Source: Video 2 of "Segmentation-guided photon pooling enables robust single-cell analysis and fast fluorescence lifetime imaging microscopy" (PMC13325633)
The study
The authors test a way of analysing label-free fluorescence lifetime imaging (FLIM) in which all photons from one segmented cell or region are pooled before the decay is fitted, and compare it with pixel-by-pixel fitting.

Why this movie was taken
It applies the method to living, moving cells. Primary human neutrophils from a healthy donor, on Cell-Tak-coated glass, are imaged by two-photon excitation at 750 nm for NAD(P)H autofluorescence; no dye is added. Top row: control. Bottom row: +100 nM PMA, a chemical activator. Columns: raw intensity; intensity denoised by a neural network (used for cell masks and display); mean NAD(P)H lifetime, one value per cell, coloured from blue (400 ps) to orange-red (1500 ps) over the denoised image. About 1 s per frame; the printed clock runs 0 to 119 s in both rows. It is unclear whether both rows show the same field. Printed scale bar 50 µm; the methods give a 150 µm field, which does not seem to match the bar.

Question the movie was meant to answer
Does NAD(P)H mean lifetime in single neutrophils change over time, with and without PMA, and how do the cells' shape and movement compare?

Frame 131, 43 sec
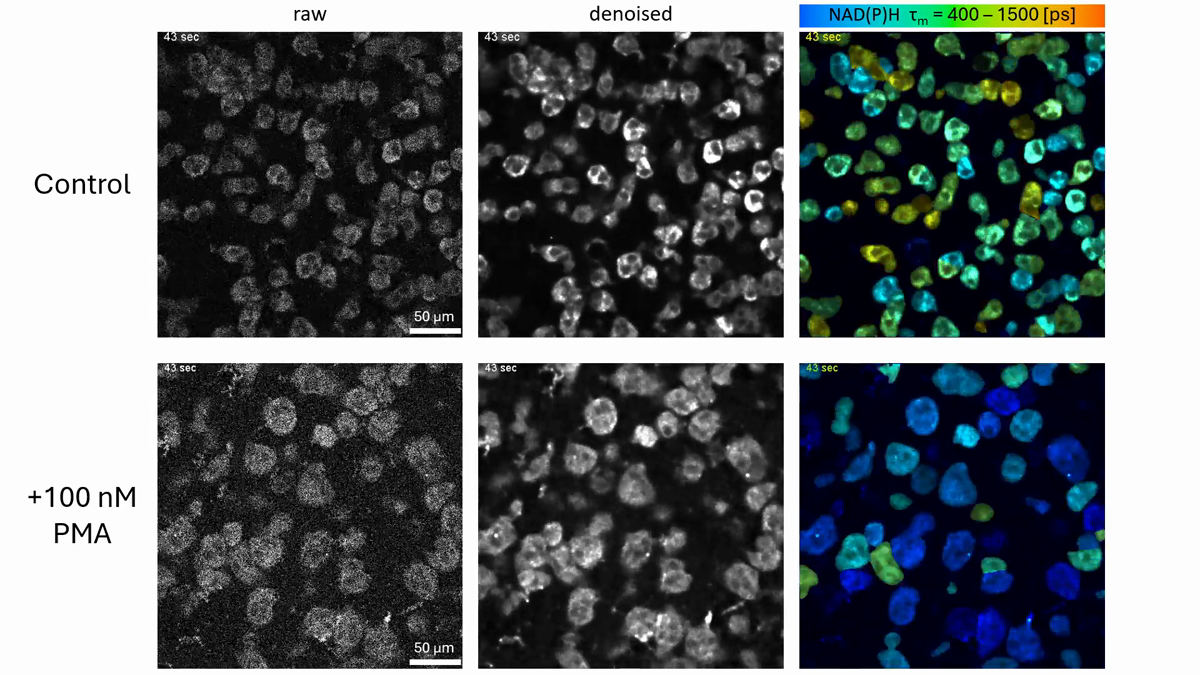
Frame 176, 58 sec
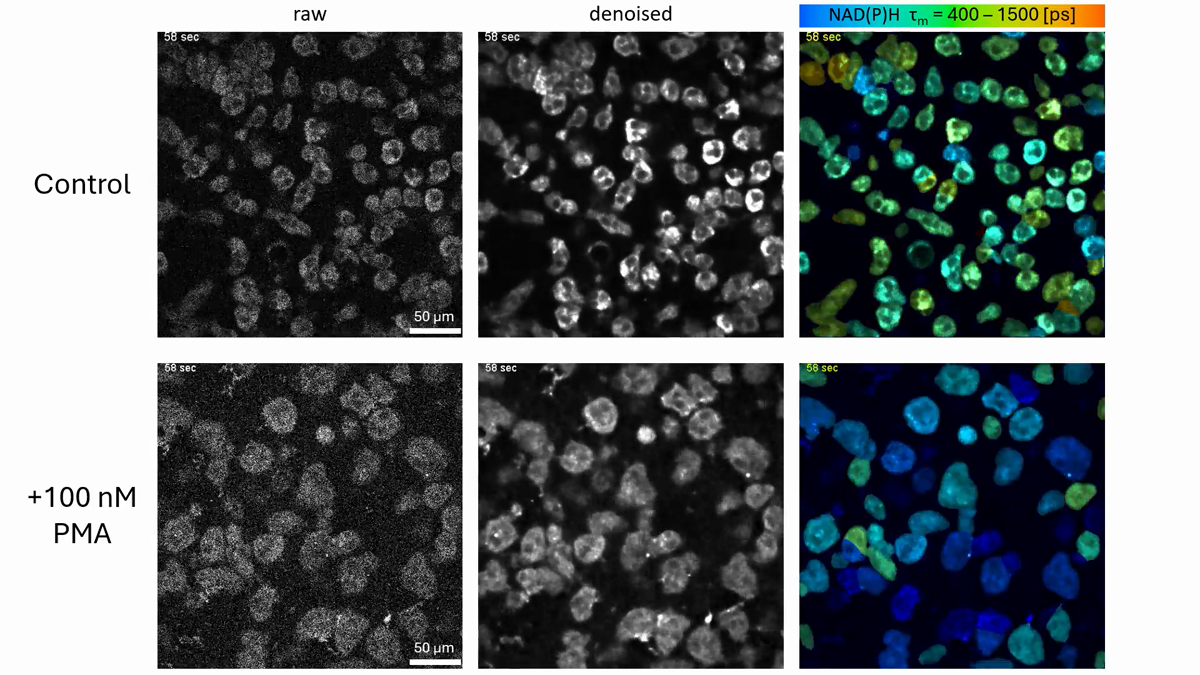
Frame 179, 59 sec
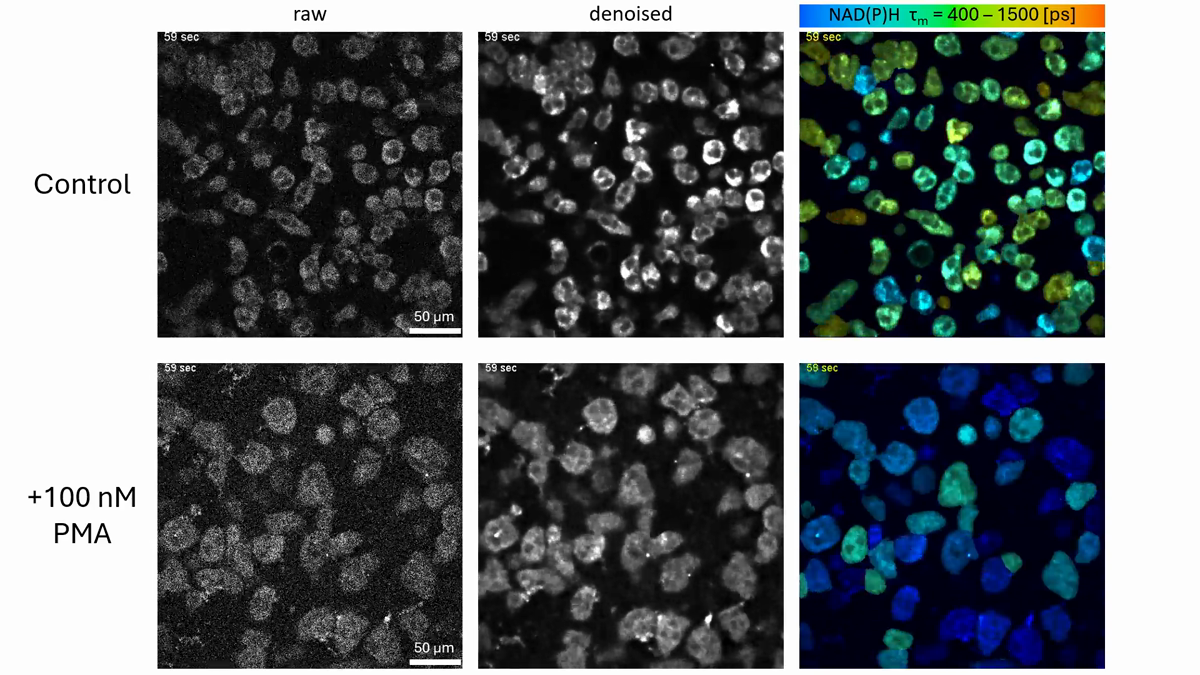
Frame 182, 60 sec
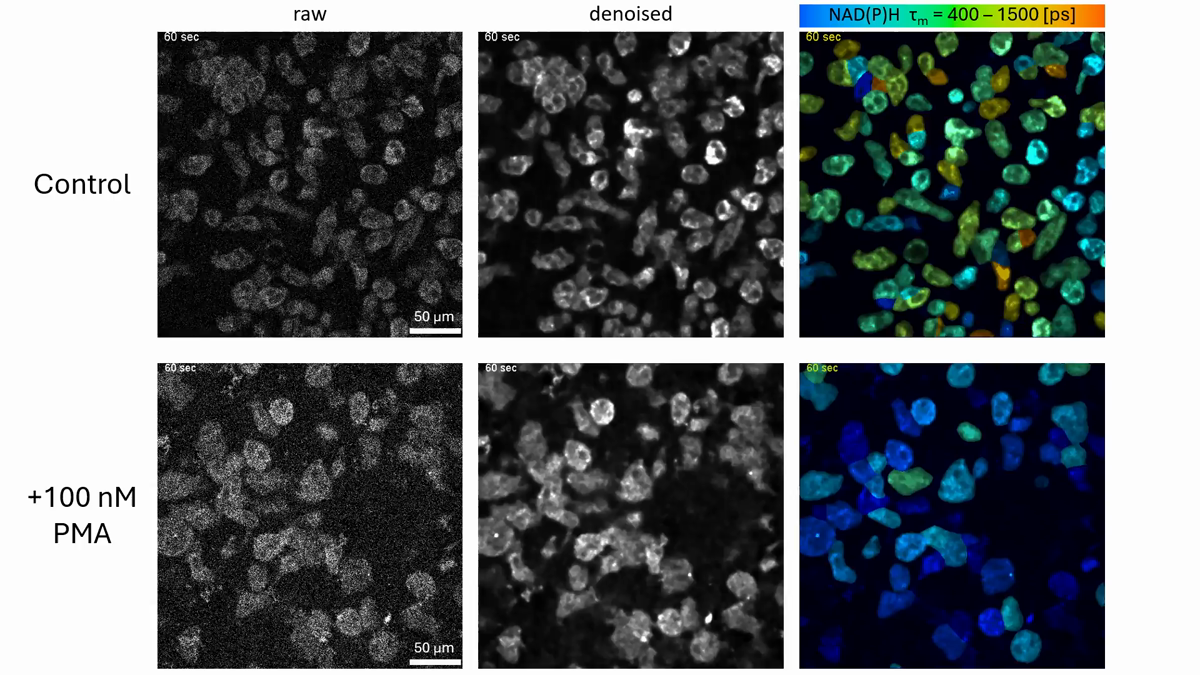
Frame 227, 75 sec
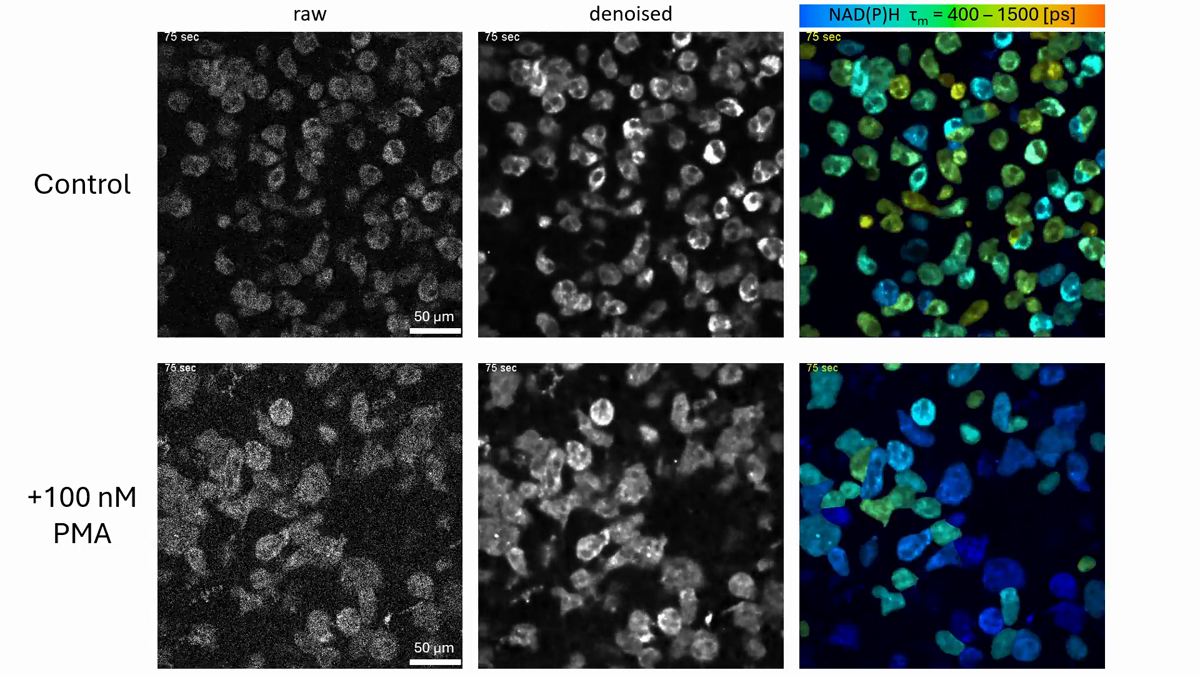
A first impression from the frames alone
PMA lifetimes end so close to that expected of free NAD(P)H that a simple free-to-bound shift may not be enough. Seen: many PMA cells sit at or near the 400 ps bottom of the display from about 40 s, and stay low after the gap. Known: free NAD(P)H has a lifetime of roughly 400 ps, and living cells keep a sizeable bound pool. Inference: read literally, almost no bound coenzyme would remain while the cells still crawl and reshape. A further short component is plausible: scatter or background photons, quenching, another fluorophore, or a biased low-photon fit. The earlier notes treated the free-fraction explanation as sufficient.

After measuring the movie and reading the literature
Glass-fixed specks may mimic metabolic change in neutrophils
In this one recording the shortest cell lifetimes after the activator are too short to be the natural coenzyme alone, and about two thirds of them sit over fixed bright specks, so stray short-lived light is a likely but untested cause of much of that tail.

The decisive tests are missing: no decays, no fit of the specks or bare glass, and no focus series on untreated cells. They cannot be run from this movie. The cause below is inferred from one PMA field, with repeated measures of a few tens of cells.

As first written, the observation overstates the case. The decoded PMA median falls from 925 to 626 ps, not to 400, in line with Fig. 5b. A 626 ps mean needs about 89% free coenzyme with ordinary component lifetimes; the paper's NADH-enzyme solution averages 641 ps, and earlier work found the same direction in 8 donors. For the typical cell a free-bound shift is numerically enough.

The tail is different. From 20 s, 15-23% of PMA masks, 4-9% of masked area, sit at the display floor; control has 0-1%. Fig. 5b shows many fits at about 30-250 ps. Simulated all-free NAD(P)H never fell to 240 ps (0 of 28 fits), whereas 20-35% instrument-fast light gave medians of 233-112 ps. A further short component, or a fit failure absent from my simulation, is needed there.

Stationary specks are a likely source of much of it. They sharpen fivefold over 40 s and stay in place across the 60 s jump. At 28-58 s, 31% of 548 speck-touching masks are at the floor against 10% of 744 farther masks; at 62-117 s, 33% of 1109 against 12% of 1187. None of 200 shifted maps matched either median difference, and every brightness bin agrees. By these counts about 68% of floor masks touch specks, where 39-45% of all masks do. With over 8% speck light, 93% of 29 masks are at the floor, and 6% of 368 with none.

Several measurements speak against a full explanation. About one third of floor masks touch no detected speck. The second epoch's dose effect is weaker: 57% of 56 masks above 8%, rho -0.33. Masks with 3-8% speck light are at the floor, but simulated 5% prompt light gives only 668 ps. Non-touching cells fell too, the farthest most (642 ps at 28-58 s). Lifetime follows elapsed time at least as closely as speck contrast, and the latter correlation vanishes at 30-60 s. Masks at speck sites were slightly low from the start.

I therefore claim only that contamination by surface-fixed light is a probable, partial cause of the lowest values (about 65%). Whether the specks come into focus, grow or settle, and whether they are coating, debris or precipitate, is untested. The control is a 60 s clip played twice. A real PMA response very likely remains in the median.

Next: fit cell-free specks and film, exclude speck pixels, refit with a fixed fast component, and step focus through untreated cells.

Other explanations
1. Free-fraction rise alone. Median: sufficient; 0.4/2.5 ns components give 626 ps at 89% free, and the paper's NADH-enzyme solution averages 641 ps. Shorter lifetime and higher free fraction after PMA were found in 8 of 8 donors. It would also explain the fall away from specks. Tail: fails, as all-free gives 400-403 ps with 0 of 28 fits <=240. About 70% as a real contributor to the median; <5% for values below ~240 ps.
2. Low-photon fit noise. Against: 0 of 28 simulated resting cells <=420 ps (300 and 2000 photons); control 0-1%. For: dim and small masks are most affected, and my fit is not SPCImage. 10%.
3. Diffuse short-lived background or film. Background/cell signal rises 0.27 to 0.34; could explain non-touching cells and the dose shortfall. Lifetime unmeasured. 30% as contributor.
4. Intracellular short-lived emitter, quenching, or bound species shorter than free (PMC12519055). For: one third of floor masks lack specks. Against: enrichment over stationary specks. 12%.
5. Red cells, very short-lived and small. Could explain small floor masks away from specks. 10%.
6. Specks growing or settling (debris, precipitate, cell release) rather than coming into focus: equally compatible with speck contamination; not separated.
7. Display illusion: hue saturates below 537 ps, but brightness decoding and Fig. 5b show real low fits. <5%.

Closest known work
Nearest, opened at passages: PMC12367685, same group, human neutrophils, 100 nM PMA; lifetime falls and free fraction rises in 8 donors, with later partial rise. P-selectin coating in that work, and red cells and moving cells masked out. Left as new here: the sub-free tail and its enrichment over stationary specks, in one field; no floor tail or specks in the passages read.
PMC13769086 (opened at passages): short-lifetime fluorescent-protein light mistaken for a metabolic shift; same kind of error, different contaminant.
PMC10002570 (opened at passages): Dopa eumelanin, amplitude mean 0.24 ns; shows such values are possible, says nothing of Cell-Tak.
PMC12519055 (opened at passages): bound species with lifetimes shorter than free; a rival.
PMC2809359, PMC5979388 (abstracts only): NADPH-oxidase FLIM. PMC13752439 (abstract only): whole-cell binned fitting.
Searches returned no paper on coverslip specks in neutrophil NAD(P)H FLIM.

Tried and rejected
Shot noise: 0 of 28 simulated resting cells at the floor, control 0-1%. Display illusion: rejected. Brightness as hidden variable: speck effect present in 4 of 4 bins in each epoch. Chance overlap: 0 of 200 shifted maps in each epoch. Tried and not in favour: speck contrast as sole driver in time (correlation ~0 at 30-60 s); monotone fall-off with distance from specks (absent); visible speck light as quantitatively sufficient at 3-8% (short against simulation). Unresolved: matching specks to the control row to prove one field, no convincing peak (0.075 against 0.063). Discarded: photon counts from raw variance, as Fano ratios differ between rows after resampling and compression.

